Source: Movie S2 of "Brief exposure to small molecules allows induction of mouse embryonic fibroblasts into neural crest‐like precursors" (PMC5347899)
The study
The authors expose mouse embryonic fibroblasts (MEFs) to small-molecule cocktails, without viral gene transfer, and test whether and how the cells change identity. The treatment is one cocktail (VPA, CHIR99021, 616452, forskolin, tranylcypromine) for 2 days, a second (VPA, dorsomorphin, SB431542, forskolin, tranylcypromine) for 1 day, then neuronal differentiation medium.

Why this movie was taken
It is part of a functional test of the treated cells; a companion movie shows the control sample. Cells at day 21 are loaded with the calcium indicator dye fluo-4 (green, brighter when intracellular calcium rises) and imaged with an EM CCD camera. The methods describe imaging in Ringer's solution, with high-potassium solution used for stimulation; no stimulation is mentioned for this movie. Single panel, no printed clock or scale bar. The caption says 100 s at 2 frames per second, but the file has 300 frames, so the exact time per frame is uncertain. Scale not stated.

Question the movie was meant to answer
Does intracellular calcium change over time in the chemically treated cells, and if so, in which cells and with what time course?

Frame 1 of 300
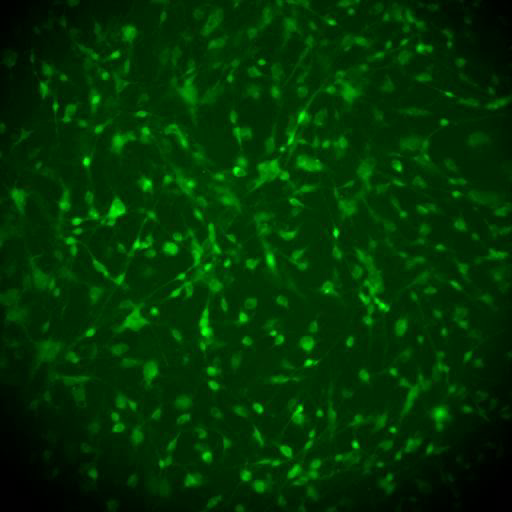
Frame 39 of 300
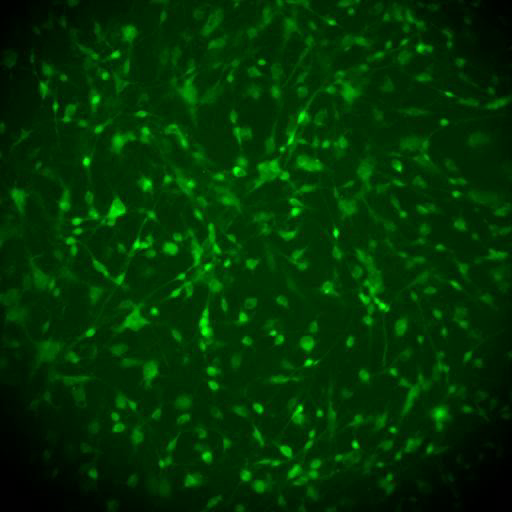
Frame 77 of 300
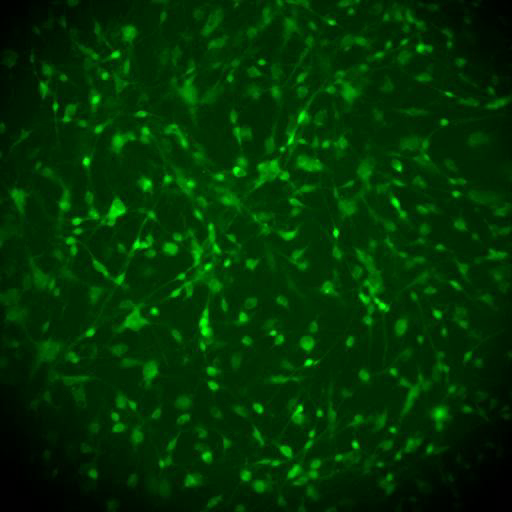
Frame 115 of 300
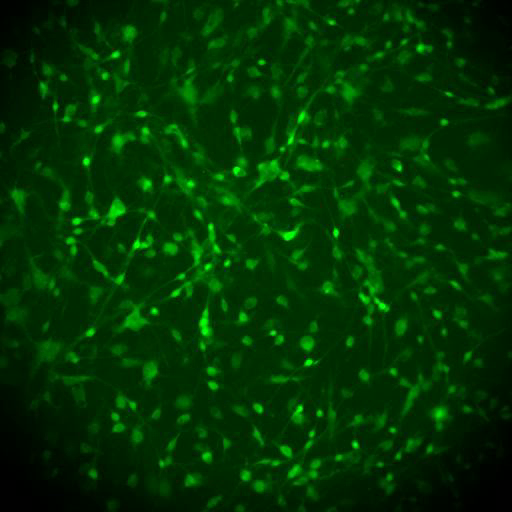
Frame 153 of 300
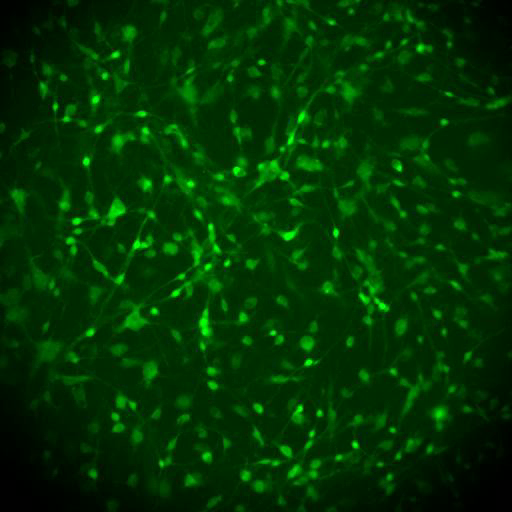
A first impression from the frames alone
Early large calcium transients are clustered in one neighbourhood and occur one after another. The notes treat active cells as scattered, but in the first ~110 frames five of the clearest events fall in one small patch: spindle already high at frame 1, compact cell at about 33-39, small cell plus process at about 43-52, slender cell at about 52-64, crescent creeping from about 50 and steep at 90-109. Only about 15 of about 425 cells in the whole field show clear transients, so this looks like more than an even scatter. A compact cell between the slender and crescent cells stays constantly bright, and no moving front is visible. That pattern does not fit a simple gap-junction wave. Possible explanations, all inferred, are slow paracrine ATP or glutamate from one source cell, contacts through thin processes that skip neighbours, a local patch of similarly converted cells, or chance. Simultaneous rises elsewhere at frames 52-70 weaken the local-recruitment reading.

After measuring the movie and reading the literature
Early calcium flashes near centre: grouping not established
In chemically treated mouse fibroblasts, at most four active objects near the centre brighten at different times early in the movie; this grouping is no more than expected once the movie's bias toward the centre is allowed for, one movie cannot tell whether one cell triggers another, and a single calcium rise is seen spreading along a thin process to a cell body.

Limits first. One movie without blockers cannot show whether one cell triggers another: on simulated recruitment my sequence tests succeeded in only 0-48% of runs, so their negative results mean little. There is no second treated calcium movie.

The cells are mouse fibroblasts pushed toward a neural crest-like, then peripheral-neuron-like state. The first reader saw five early calcium transients in one central neighbourhood, one after another. All five are real: the spindle is at maximum at frame 1, the compact cell peaks at 44, a process steps up at 47-49, the slender cell peaks at 64 and the crescent creeps from about 50 and climbs at 90-109. But the slender cell is about 100 pixels away, and the 'small cell' is mostly a process ending on the crescent. The patch holds four objects at most, perhaps three cells.

Blind detection found 13 active among 422 regions, nine in frames 1-128. Position shuffles favour grouping in part: densest disc p=0.002-0.025 at three thresholds, 0.16 at the fourth; mean distance p at most 0.014. Nearest-neighbour distance mostly does not (p=0.10-0.25; 0.046 at one threshold). A scan correcting for the chosen window gives p=0.01-0.5, or 0.11-0.99 with the process merged into the crescent. Active regions lie nearer the field centre than the rest, and matching for that leaves disc p=0.37 and mean distance p=0.096, although the match over-corrects because the patch is itself central. So grouping beyond a central bias is not established. Whether that bias is optical or a patch of similar cells is untested.

One event deserves mention. A rise begins at the process near frame 47 and spreads in order to the crescent body by about 52-55, and backward too. Compression blurs timing by a few frames. Of seven flares in this process, one is followed by a clear new crescent rise; two are ambiguous, two hidden by clipping, and two show none. The crescent's large rise comes 40 frames later. It may be one cell's neurite and body; two coupled cells and causation are unproven.

The control has no rise above 20% but shows fewer, larger cells. The paper reports slow transients in treated cells and none in controls; Figure 2D shows two cells rising within about a second, one with a brightening process. Spatial order is not analysed. Locally correlated calcium in neural progenitors and signals along thin links are known. What remains new is a single process-borne rise in converted fibroblasts.

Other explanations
(1) Local patch of similarly converted cells (about 25%). FOR: spatial excess without order; mean distance low over the whole movie (p=0.003-0.026 at thr 0.15-0.3). AGAINST: p=0.076 at thr 0.4, no late disc excess, radius-matched p=0.37. No cell-identity marker in the movie.
(2) Recruitment of neighbours by paracrine ATP or glutamate, or through contacts (about 13% for the patch). FOR: irregular lags in a patch. AGAINST: bystanders flat; order not outward from the spindle. Knox and Mantel were negative but had 0-48% power, so they do not exclude it.
(3) Simple gap-junction wave (about 2%): adjacent cells silent, no front across cells.
(4) Artefact for the events themselves: drift absent, compression too small to make the largest (40-190%) transients; central detection bias belongs to the best explanation.
SUB-EVENT, process to crescent (separate from the shares above; ordered spread rather than coincidence about 65%). FOR: ordered onset; only 6 of 422 ROIs rise >=10% over f46-58, two of them on the process. AGAINST or limiting: 1 of 7 node flares (f45) has a clear new crescent rise; f80 (crescent already creeping) and f281 (+5 against a prior +3) are ambiguous; f137 and f185 are untestable because the crescent is clipped; f236 and f255 show none, the crescent falling. Spread goes both ways from the node, and 10% rises were three times commoner than average at that time (1.4% vs 0.5% of ROIs). One cell's own neurite or two coupled cells: cannot tell.

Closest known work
Nearest: PMC4166320 (opened): fluo-3 imaging of spontaneous calcium in mouse ES-derived neural progenitors; close cells are strongly correlated, scrambled data are not, and gap-junction block or Connexin 43 knockdown (their earlier work) disrupts it. Same: spontaneous activity and local grouping in immature neural cells, with shuffles. Differs: repeated correlated activity over about 30 min. It warns that few peaks or plateaus give false links, which applies here.
PMC3469499 (passages opened): nanotubes carry calcium signals from stimulated astrocytes to distant immature neurons; an unconnected neighbour showed no depolarisation. Differs: mechanical stimulation, proven links.
PMC5845705 (passages opened): network-wide synchrony in human stem-cell-derived neurons, gap-junction dependent.
PMC8534573: search abstract only.
PMC5347899, source, opened. LEFT AS NEW: only that one process-borne rise is seen in chemically converted fibroblasts; 7 searches found no test of spatial clustering in such cells.

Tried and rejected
Knox and Mantel as evidence against recruitment: dropped, power 0-48%. Drift: rejected. Detrended peak ranking mixes ramps with transients, replaced by a 25-frame rise detector. Thr 0.2 disc (p=0.002): probably inflated by one contaminated ROI; thr 0.15 disc (p=0.003) was not inspected ROI by ROI and stands as evidence against me. Slender cell as patch member: about 100 px away. Fibre near (290,150) as input to the node's f137 flare: mixed with codec blocks, not pursued. Lists for the scan in a check were compiled by hand; its many settings are not corrected for each other.

